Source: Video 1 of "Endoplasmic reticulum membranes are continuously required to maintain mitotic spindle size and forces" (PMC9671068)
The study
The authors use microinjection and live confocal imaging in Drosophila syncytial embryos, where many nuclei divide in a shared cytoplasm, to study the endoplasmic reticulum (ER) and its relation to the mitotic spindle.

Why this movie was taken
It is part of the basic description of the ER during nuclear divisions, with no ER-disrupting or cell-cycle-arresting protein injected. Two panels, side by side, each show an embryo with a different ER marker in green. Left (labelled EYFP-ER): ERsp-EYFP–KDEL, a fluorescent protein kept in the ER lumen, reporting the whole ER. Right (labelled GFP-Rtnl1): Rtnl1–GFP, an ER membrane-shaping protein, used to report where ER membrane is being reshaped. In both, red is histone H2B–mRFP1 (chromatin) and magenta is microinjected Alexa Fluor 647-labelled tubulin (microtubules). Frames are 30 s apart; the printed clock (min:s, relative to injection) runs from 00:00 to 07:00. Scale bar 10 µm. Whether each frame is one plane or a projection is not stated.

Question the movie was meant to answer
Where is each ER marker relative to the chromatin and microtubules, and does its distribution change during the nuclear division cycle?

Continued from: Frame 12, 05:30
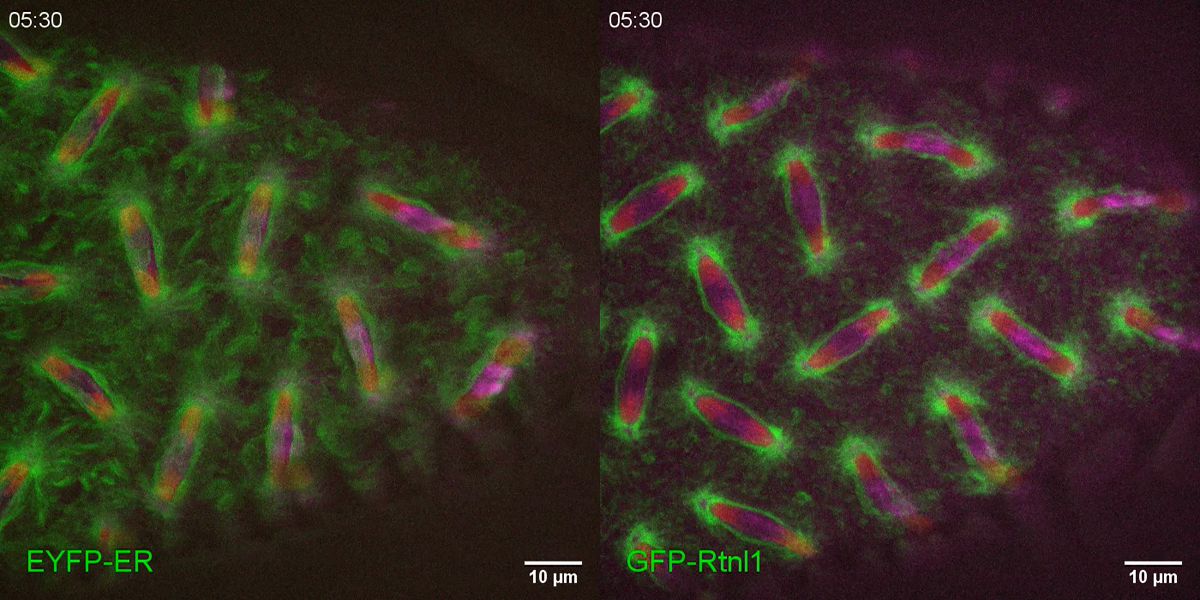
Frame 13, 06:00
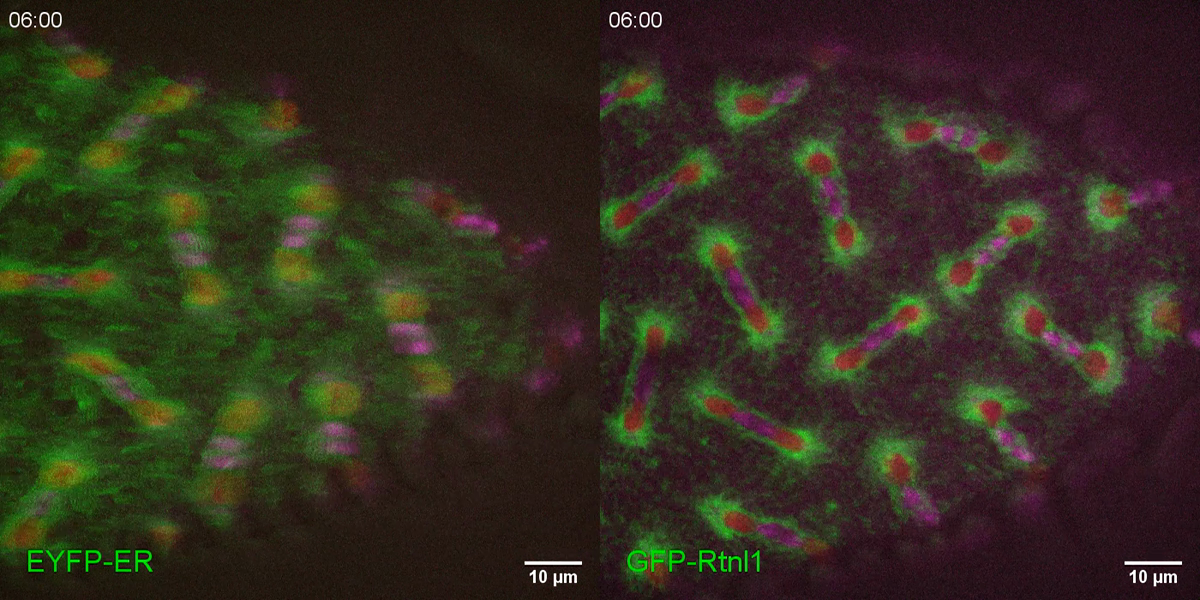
Spindles near the tip of both embryos have reached telophase, while those farthest from it are still in late anaphase. In the Rtnl1 embryo, chromosome sets nearer the tip have compacted into rounded balls about 13 µm from their sisters, as expected when chromosome arms finish retracting and daughter nuclei begin to form; the deeper sets are still elongated. Near the tip, tubulin has concentrated into paired blocks flanking a dimmer gap. This is probably the central spindle bundling around its antiparallel overlap, where dense crosslinkers could reduce labelled tubulin.

Rtnl1 membrane around the advanced spindles has become dumbbell-shaped: broad halos enclose each daughter chromatin mass, joined by narrow sleeves along the midzone, with Rtnl1 already lying between the tubulin blocks in a few. Deeper spindles keep a slim, continuous envelope. The old spindle envelope is thus pinching inward as ER gathers around each daughter, although envelope sealing cannot be judged. Rtnl1 remains low between spindles.

Nuclei surge toward the embryo's tip, by about 8 µm in the lumenal-marker embryo and 2–6 µm in the Rtnl1 embryo, where the shift is larger near the tip. Such collective poleward movement after metaphase is known in fly embryos (PMC8641897). It blurs the lumenal embryo, so its ER streaks, rounded chromatin and ER-chromatin overlap are unreliable.

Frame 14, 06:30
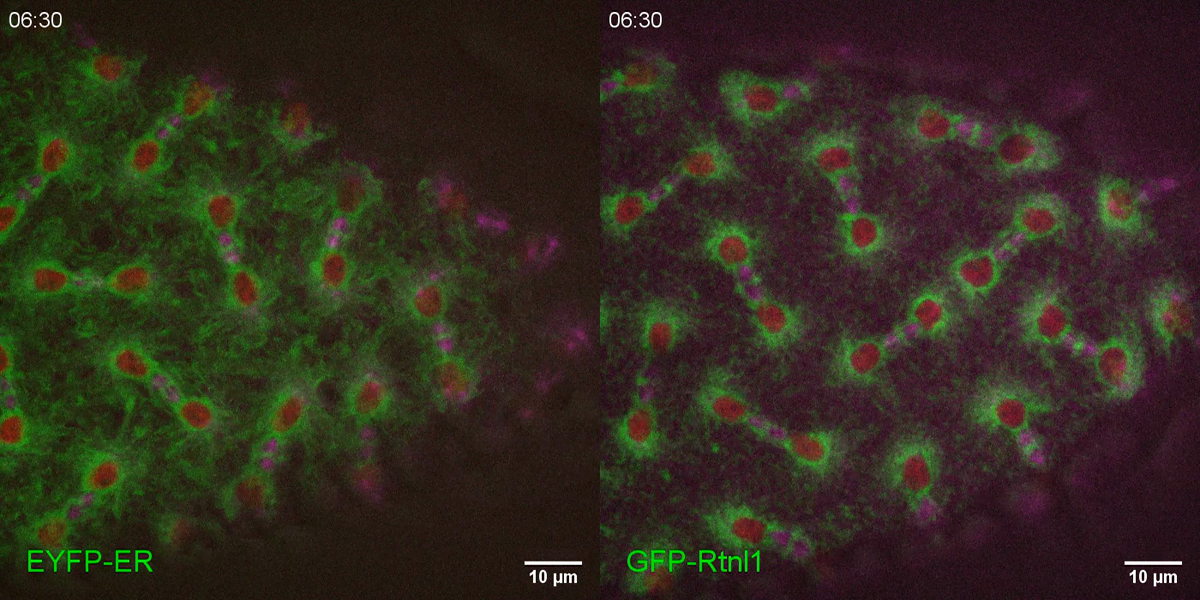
Both embryos are rebuilding daughter nuclei in telophase. Chromatin now forms smooth-edged, slightly mottled ovals, as expected when falling Cdk1 activity allows decondensation and nuclear growth. In the Rtnl1 embryo, sister nuclei have moved about a tenth farther apart in 30 s, to roughly 14 µm, so spindle elongation or aster-driven spacing is still acting.

Both ER markers form a continuous-looking layer around each daughter, probably including the new nuclear envelope, although sealing cannot be judged. The lumenal marker no longer overlaps chromatin, so the earlier overlap was largely blur. The central spindle has shrunk to small paired tubulin spots, and in most Rtnl1-embryo pairs and many lumenal-marker pairs ER now peaks between them, often as brightly as the nuclear rim. ER at the midbody is known in these embryos (PMC4331435, PMC6932760). Thin ER still links many sisters, so the old spindle envelope has narrowed to a tether.

New microtubule asters radiate around many daughters, and some tip nuclei of the lumenal-marker embryo carry two tubulin spots, probably separating centrosomes. Rtnl1 spreads into broader, frayed halos, supporting release from its tight polar gathering and perhaps following these asters. Lumenal ER again shows curved profiles throughout the cytoplasm. Nuclei still drift toward the tip, about 3 µm in the Rtnl1 embryo and up to 7 µm in the lumenal-marker embryo.

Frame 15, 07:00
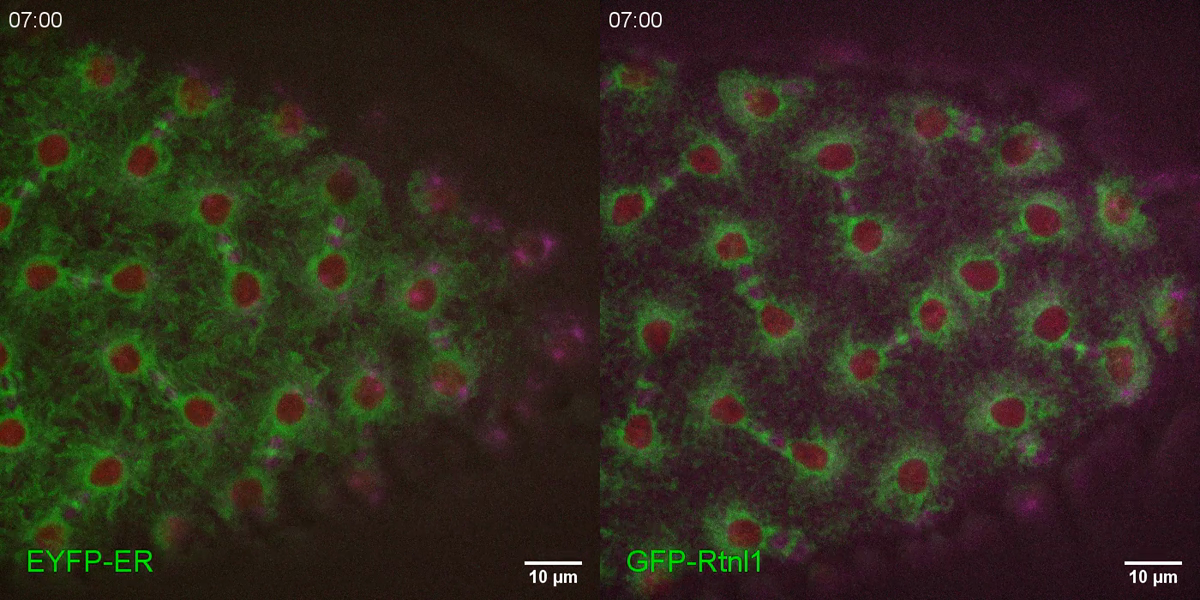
Both embryos are carrying their daughter nuclei out of telophase toward interphase. Chromatin becomes larger, rounder and more even, its cross-section growing by roughly a fifth, consistent with decondensation and import into growing nuclei, and the ER markers stay outside it; envelope sealing remains untested. Sister nuclei keep moving apart, by roughly 8–11% to about 15.5 µm, while the drift toward the tip has essentially stopped.

The midzone tubulin spots fade or shrink, probably as the central spindle disassembles. Both Rtnl1 and the lumenal marker now stand out in a small patch on many tethers, between the remaining spots and about as bright as the nuclear rims, so the patch holds general ER rather than Rtnl1 alone. It could be old spindle envelope collapsing there, or membrane filling the space vacated by microtubules.

Asters persist around the daughters, and several tip nuclei carry paired tubulin spots, probably duplicated centrosomes separating for the next cycle. Rtnl1 keeps a distinct nuclear rim inside a broad, feathery halo. Lumenal ER surrounds nuclei and fills the cytoplasm. Both markers therefore follow the division cycle, but Rtnl1 concentrates more strongly, first at spindle poles, then around daughter nuclei.

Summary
In these embryos, each nucleus builds its spindle inside an ER-derived membrane envelope that is reshaped and passed to two daughters without visible dispersal. At 00:00, intact-looking nuclei exclude tubulin, and Rtnl1 is already enriched beside the centrosomes. As chromosomes condense, Rtnl1 gathers into polar caps. Tubulin enters most nuclei of the Rtnl1 embryo by about 02:00, starting near the tip at 01:30, and begins to enter those of the lumenal-marker embryo at 02:30, marking envelope permeability. Growing spindles then draw the persisting membrane into tapered shapes (03:30–04:30), probably by microtubule pushing, around chromosomes already in ragged bands. By 05:00 both embryos are in anaphase; chromosomes separate inside the slimming envelope, and polar ER loosens, perhaps as Cdk1 activity falls. From 05:30 nuclei surge toward the embryo's tip. In telophase (06:00–06:30, tip first), the envelope pinches along the midzone and ER surrounds each chromatin mass. By 07:00, daughters have rounded, sisters are still moving apart, new asters are present, and thin ER tethers still link many sisters.

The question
Both markers lie outside chromatin before mitosis, enclose the spindle during it and surround daughter nuclei afterwards, so both distributions change with the cycle. The lumenal marker fills the cytoplasm throughout but also gathers at the poles, from about twice the cytoplasmic level at 00:00 to about four times at 04:00. Rtnl1 is more selective: about fivefold at 00:00, tenfold at 03:00–04:00, in looser collars at 05:30 and perinuclear halos at 07:00. Polar enrichment thus roughly doubles for both, with Rtnl1 higher from the start. The movie answers clearly for location and timing. It answers only partly for the marker difference, because the markers are in separate, slightly asynchronous embryos imaged at different brightness. It cannot show whether microtubules move Rtnl1 or whether Rtnl1 shapes the membrane.

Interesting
Rtnl1 gathers at centrosomes by 01:00, before tubulin entry, levels off by about 03:30 and loosens in anaphase. Recruitment may therefore depend on asters and Cdk1 rather than envelope opening. Other work supports this: polar Rtnl1 needs dynamic, probably astral microtubules but largely not dynein (PMC6932760), and mitotic ER reorganisation needs mitotic cyclins, with cyclin A sufficient to start it (PMC4331435). What links Rtnl1 membrane to the asters remains open; imaging both markers in one embryo would show whether Rtnl1 truly leads.

Tubulin entry and anaphase appear first near the tip and edge in both embryos. Mitotic waves are known to start at the embryo poles (PMC3813724), which fits. Tip and edge positions overlap in this field, and curvature puts edge nuclei at different optical levels, so the exact path is uncertain; volumetric imaging would resolve it.

At 06:30–07:00, small ER patches sit on many inter-sister tethers between the tubulin spots, in both markers. They could be collapsed old envelope, or curved membrane that helps sever the tether. The patches are visible, but their role is a guess. Correlative electron microscopy would show their structure; following tethers after Rtnl1 loss would test function.

